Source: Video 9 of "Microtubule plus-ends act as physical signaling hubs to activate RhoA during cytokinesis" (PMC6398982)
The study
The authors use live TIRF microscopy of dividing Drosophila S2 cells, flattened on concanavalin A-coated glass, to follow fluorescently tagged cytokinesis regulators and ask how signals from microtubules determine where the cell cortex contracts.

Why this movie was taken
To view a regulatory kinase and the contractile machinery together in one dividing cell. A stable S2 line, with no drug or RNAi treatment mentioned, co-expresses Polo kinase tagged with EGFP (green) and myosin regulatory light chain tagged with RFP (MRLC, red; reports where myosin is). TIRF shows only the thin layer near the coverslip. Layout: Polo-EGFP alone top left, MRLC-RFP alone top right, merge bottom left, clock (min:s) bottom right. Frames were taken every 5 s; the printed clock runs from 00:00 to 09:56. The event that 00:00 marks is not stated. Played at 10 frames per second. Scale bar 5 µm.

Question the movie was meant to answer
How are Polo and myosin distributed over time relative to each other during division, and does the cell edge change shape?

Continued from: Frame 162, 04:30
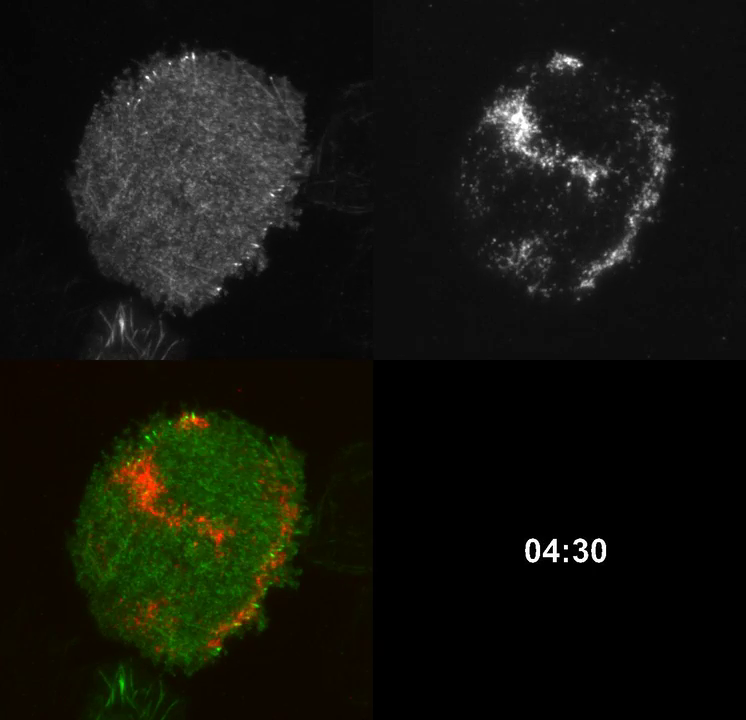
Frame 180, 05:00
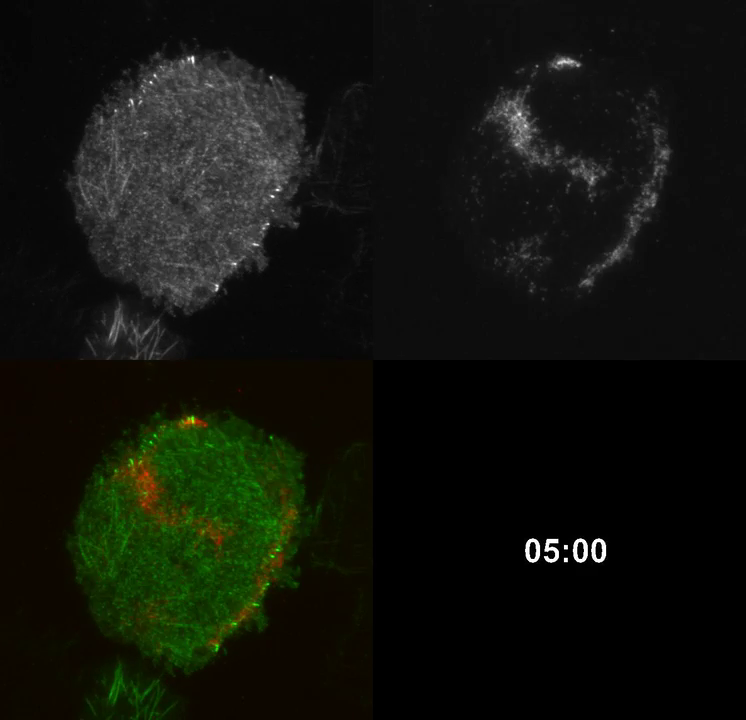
The cell is now focusing its cortical myosin tightly at stretches of margin that carry bright Polo tips. The small myosin focus tightens by 04:45 from a loose cluster into a compact bar along the edge, with Polo streaks touching it. The far arc narrows and loses stray puncta, while Polo spots line its outer side. Both changes begin while MRLC is still bright, so the general dimming at 05:00, the familiar flicker, does not explain them. The sparse margin opposite the far arc has long Polo fibres but few bright tips.

This strengthens the match between Polo tips and edge myosin that began to show after 03:05. Microtubule tips could be locally promoting Rho1 signalling through Polo, but the association does not show cause, and Rho1 is not imaged.

Polo-bearing fibres extend over more of the footprint from 04:45, probably microtubules near the cortex. The bridge stays put, without Polo enrichment. The margin shows no furrow, but by 05:00 the solid footprint has drawn in by roughly 0.3–0.5 µm at both Polo-marked stretches, so contraction may be starting there.

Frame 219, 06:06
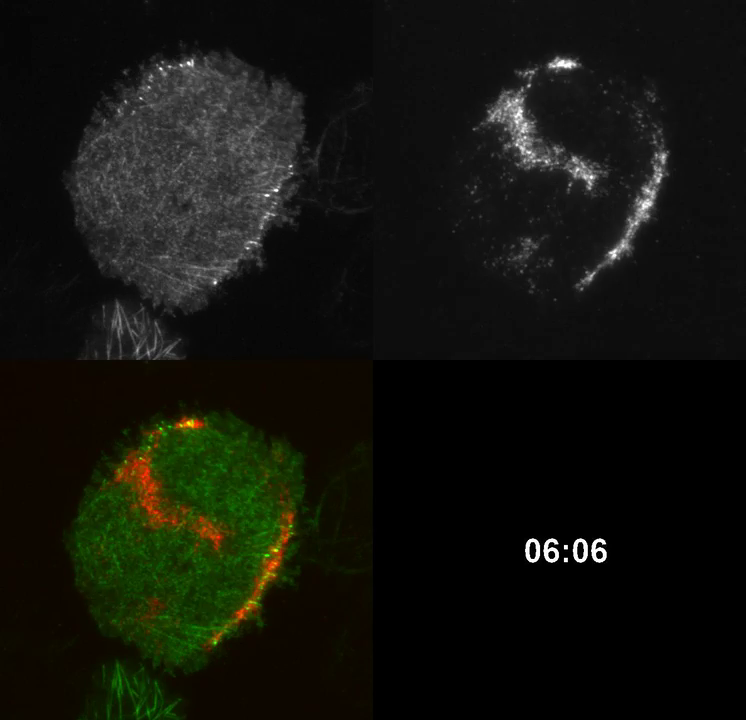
The cell now seems to be marking two opposite cortical zones for contraction and starting to pull there. Comparing moments with bright MRLC (05:11, 05:41, 06:06), the far arc condenses from loose clusters into a narrow, nearly continuous bar, while the loose puncta beyond one end of it and the loose group on the sparse side thin out. That contrast is more than flicker and fits myosin assembling or being retained at the bar as it is lost elsewhere.

Polo sorts similarly: by 06:06 its bright tips crowd the bar's outer half and the margin between the dense patch and the small focus, and several fibres run from the interior toward the bar. Long fibres along the sparse margin have faded. Microtubules reaching these zones are probably being stabilised or loaded with Polo, which could sustain local Rho1 activation, though neither is shown here.

The bridge persists between the two zones without Polo enrichment, perhaps as part of a future equator across the adherent cortex. There is no deep furrow, but the solid footprint has retreated by about 0.5–0.9 µm beside both zones and much less elsewhere. Patterning therefore overlaps with the first, shallow ingression.

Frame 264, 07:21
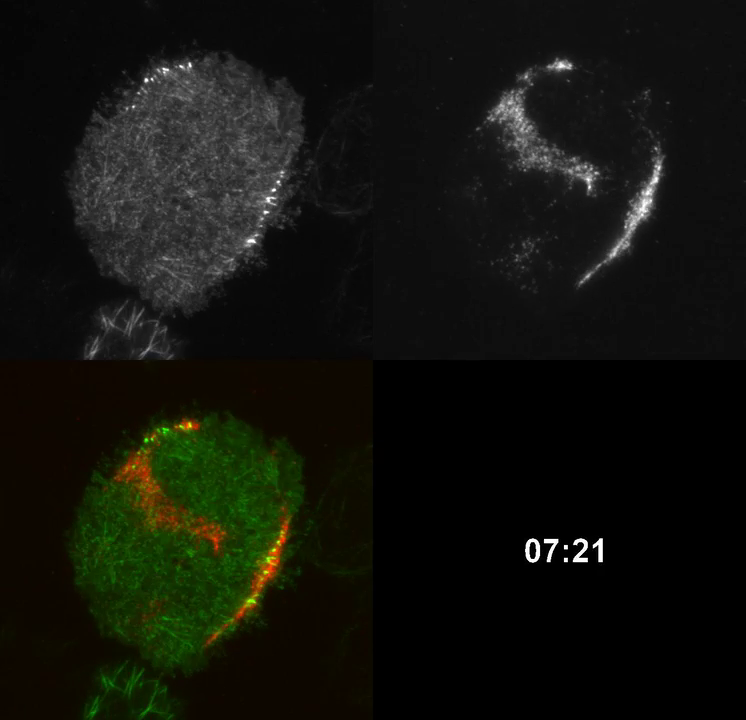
The cell is sharpening its two opposite contractile zones, and its edge is yielding at both. The far myosin bar tightens into a spindle shape, thick in the middle and tapered at both ends, as the puncta beyond one end thin further. Across the cell, myosin fills the strand between the dense patch and the small focus, making one continuous arc along that margin, while the patch itself grows fainter.

Polo narrows with it. Its tips become fewer, brighter and confined to these arcs; the spot near the bar's far end disappears and the long fibres beside it fade. Microtubules bearing Polo are probably being retained mainly where they contact the equatorial cortex, where Polo could help sustain Rho1 signalling.

Beside both arcs the footprint looks flattened, with faint ruffles left outside, and tips sit further inward. The solid edge is now roughly 1 µm inside its starting line at both arcs, and only about 0.25 µm at the margin between the bar and the small focus. A local retreat of this kind fits contraction at the two zones rather than a general shrinking, although there is no deep furrow. The bridge persists without Polo enrichment and looks looser, so myosin there may not be under the same control.

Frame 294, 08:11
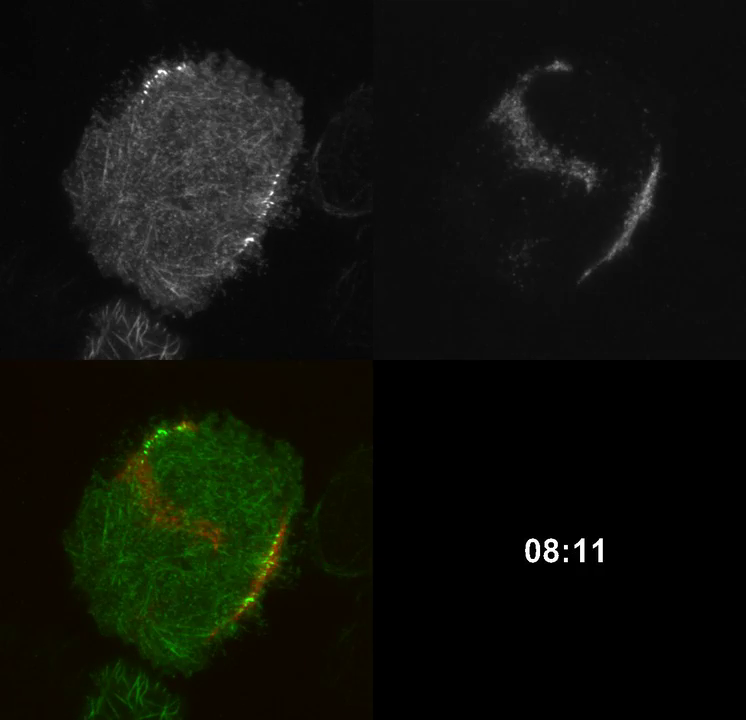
The cell is contracting slowly at both Polo-marked zones. On the side of the dense patch the margin has become slightly concave and the Polo tips have moved inward into a shorter, tighter row, while the outlying tip beside the patch is lost. At the far bar the edge stays straighter but has moved at least as far: it is now about 1.4 µm inside its starting line, against about 1 µm on the patch side. The edge between the zones has moved only about 0.3 µm. Shortening of the myosin-rich cortex would draw in both membrane and attached tips, although this is not yet a deep furrow.

Myosin is largely holding its pattern: the bar and bridge persist, the bridge without Polo enrichment, and the dimming by 08:11 is the familiar flicker. Force may therefore come from the existing network without further visible accumulation.

Longer Polo fibres spread through the rest of the footprint, most clearly from about 07:46, before that dimming. The neighbours' fibres do not sharpen with them, so an imaging cause is unlikely. They may be microtubules regaining Polo as mitosis ends: in fly cells, PP2A-Tws strips mitotic phosphates from Map205 and lets it bind Polo on microtubules again (PMC11682627).

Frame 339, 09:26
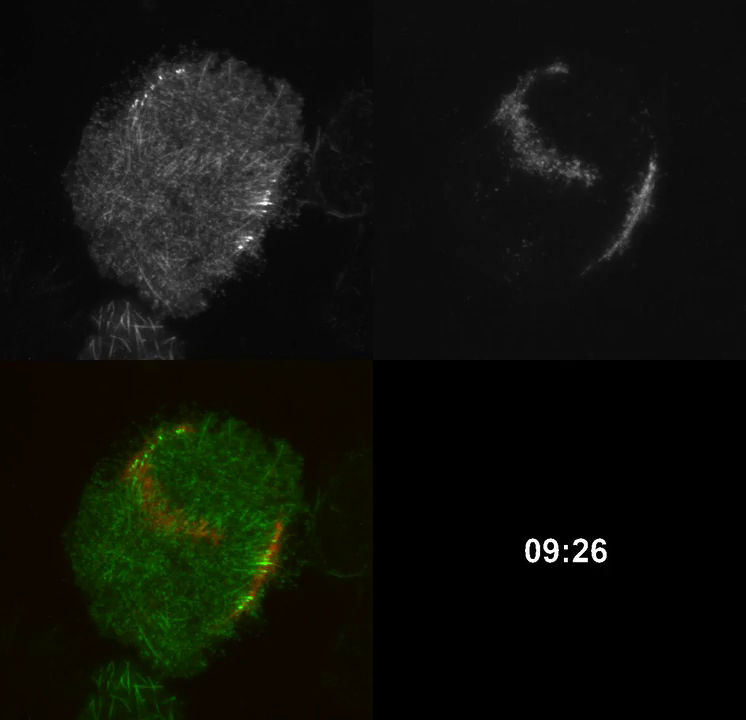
The cell now appears to be organising microtubules into bundles aimed at the far contractile zone. Between 08:46 and 09:11, Polo along the myosin bar changes from a row of dots into short parallel streaks pointing inward, and by 09:26 they are bright, with finer fibres running toward them from the interior. The change begins while MRLC is bright, so the flicker does not explain it. The microtubules there are probably being stabilised and bundled, or loaded with Polo further back from their tips, as midzone microtubules often are in anaphase.

The opposite zone differs. Its Polo tips shift toward the dense patch, where longer fibres now reach, and the small myosin focus at the other end of that arc fades, so this zone is re-centring toward the end of the bridge. Myosin keeps its bar and bridge, still separated by a gap and without Polo enrichment on the bridge. The edge on the patch side draws in by a further 0.2–0.3 µm and the bar side by less, so contraction continues slowly, and the two zones need not hold equal Polo.

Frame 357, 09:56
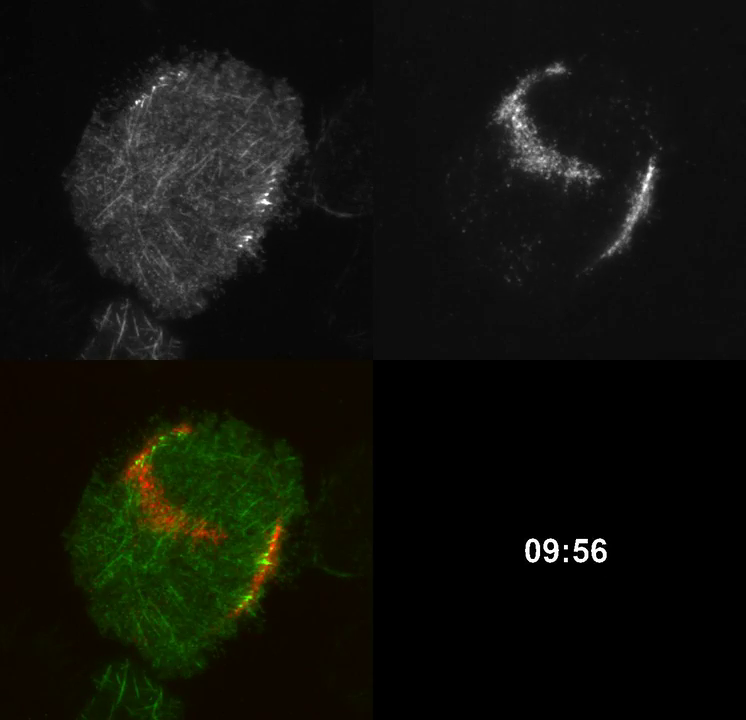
The cell ends the movie with its contractile zones established but its division unfinished. Myosin keeps both the bar and the bridge through another flicker, without closing the gap between them. The bar's thin tapered end continues to lose signal and is only sparse puncta by 09:51–09:56, and the small focus at the opposite edge fades too, so myosin is being confined closer to the ends of the bridge's line.

Polo-bearing fibres remain widespread across the footprint, with long, roughly parallel ones in the half away from the bridge's concave side. They continue a gradual gain that began minutes ago rather than a sudden change. Microtubules are probably growing along the adherent cortex or regaining Polo as mitosis ends. At the bar, Polo's inward streaks shorten into compact wedges, so the extended bundles of 09:26 were not sustained, although Polo stays concentrated there.

Overall, Polo tips and edge myosin gathered together at two stretches of margin, and the edge then drew in there by about 1.2–1.7 µm while the margin between bar and small focus hardly moved. This is consistent with local Polo-dependent signalling. The Polo-poor bridge shows that cortical myosin can also persist without comparable Polo enrichment. No deep furrow forms by 09:56.

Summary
The cell turns spindle geometry into local cortical contraction. In animal cells generally, Polo helps centralspindlin recruit and activate a RhoGEF, and Rho1 then drives actomyosin assembly. Here Polo began dispersed across the adherent cortex while myosin formed a broken ring (00:00). By 01:40 much of the ring had thinned, leaving a dense patch. From 02:55 to about 04:00 myosin gathered into a bridge from that patch into the interior, without Polo enrichment. Over the same minutes it also formed a line along the far margin, where bright Polo spots, probably microtubule tips, had collected, and by 04:30 a focus opposite had Polo spots too. Between 05:00 and 06:06 tips and myosin sharpened into two opposite arcs, with the far arc becoming a bar, while stray clusters were lost. The edge began to draw in at both arcs by about 05:00 and had moved roughly 1.2–1.7 µm by 09:56. Polo also spread gradually onto many fibres, probably microtubules. Myosin kept its bar and bridge, but no deep furrow had formed. The repeated one-step MRLC dips are an imaging fluctuation, since the background outside the cell dips too.

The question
The movie answers most of it. Polo goes from dispersed, with a few edge spots (00:00), to bright tips along two opposite stretches of the edge (06:06), which persist unevenly to 09:56. Myosin goes from a broad ring to the far bar and the opposite arc with its bridge. At the far margin Polo spots were present before myosin gathered among them (01:40, then 03:05–03:40). The bridge and dense patch, by contrast, formed without matching Polo. Polo tips therefore track edge myosin, not every myosin site. The edge does change shape: it retreats beside both arcs, detectably by 05:00 and clearly by 06:06, while the margin between the bar and the small focus moves only about 0.2 µm. The movie shows neither complete furrowing nor that Polo causes myosin recruitment.

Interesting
First, the bridge holds myosin for minutes without matching Polo. It may lie on equatorial cortex signalled from the spindle midzone above: in a companion recording of another cell with Polo and a Rho1 reporter, the reporter forms a band about three times brighter than its surroundings across the adherent surface, with no Polo enrichment. I am confident of the mismatch, less of the reason. Imaging the Rho1 reporter or tagged Pebble with MRLC, and adding a Polo inhibitor once the bridge exists, would test this.

Second, myosin thinned over much of the ring before Polo tips concentrated. A general drop in myosin activation, with local retention, could clear the future poles; selective detachment is less likely because Polo stayed even. I am confident of the thinning, since the loss was uneven and then stopped in the patch while other arcs kept falling. An anaphase marker and phospho-MRLC staining would help explain it.

Third, Polo spread onto fibres while staying at the zones. Polo may regain binding to microtubule lattices as mitotic kinases decline and PP2A-Tws restores its binding to Map205 (PMC11682627), or more microtubules may reach the glass. I am confident of the change, less of its cause. Co-imaging tubulin and depleting Map205 would separate these.

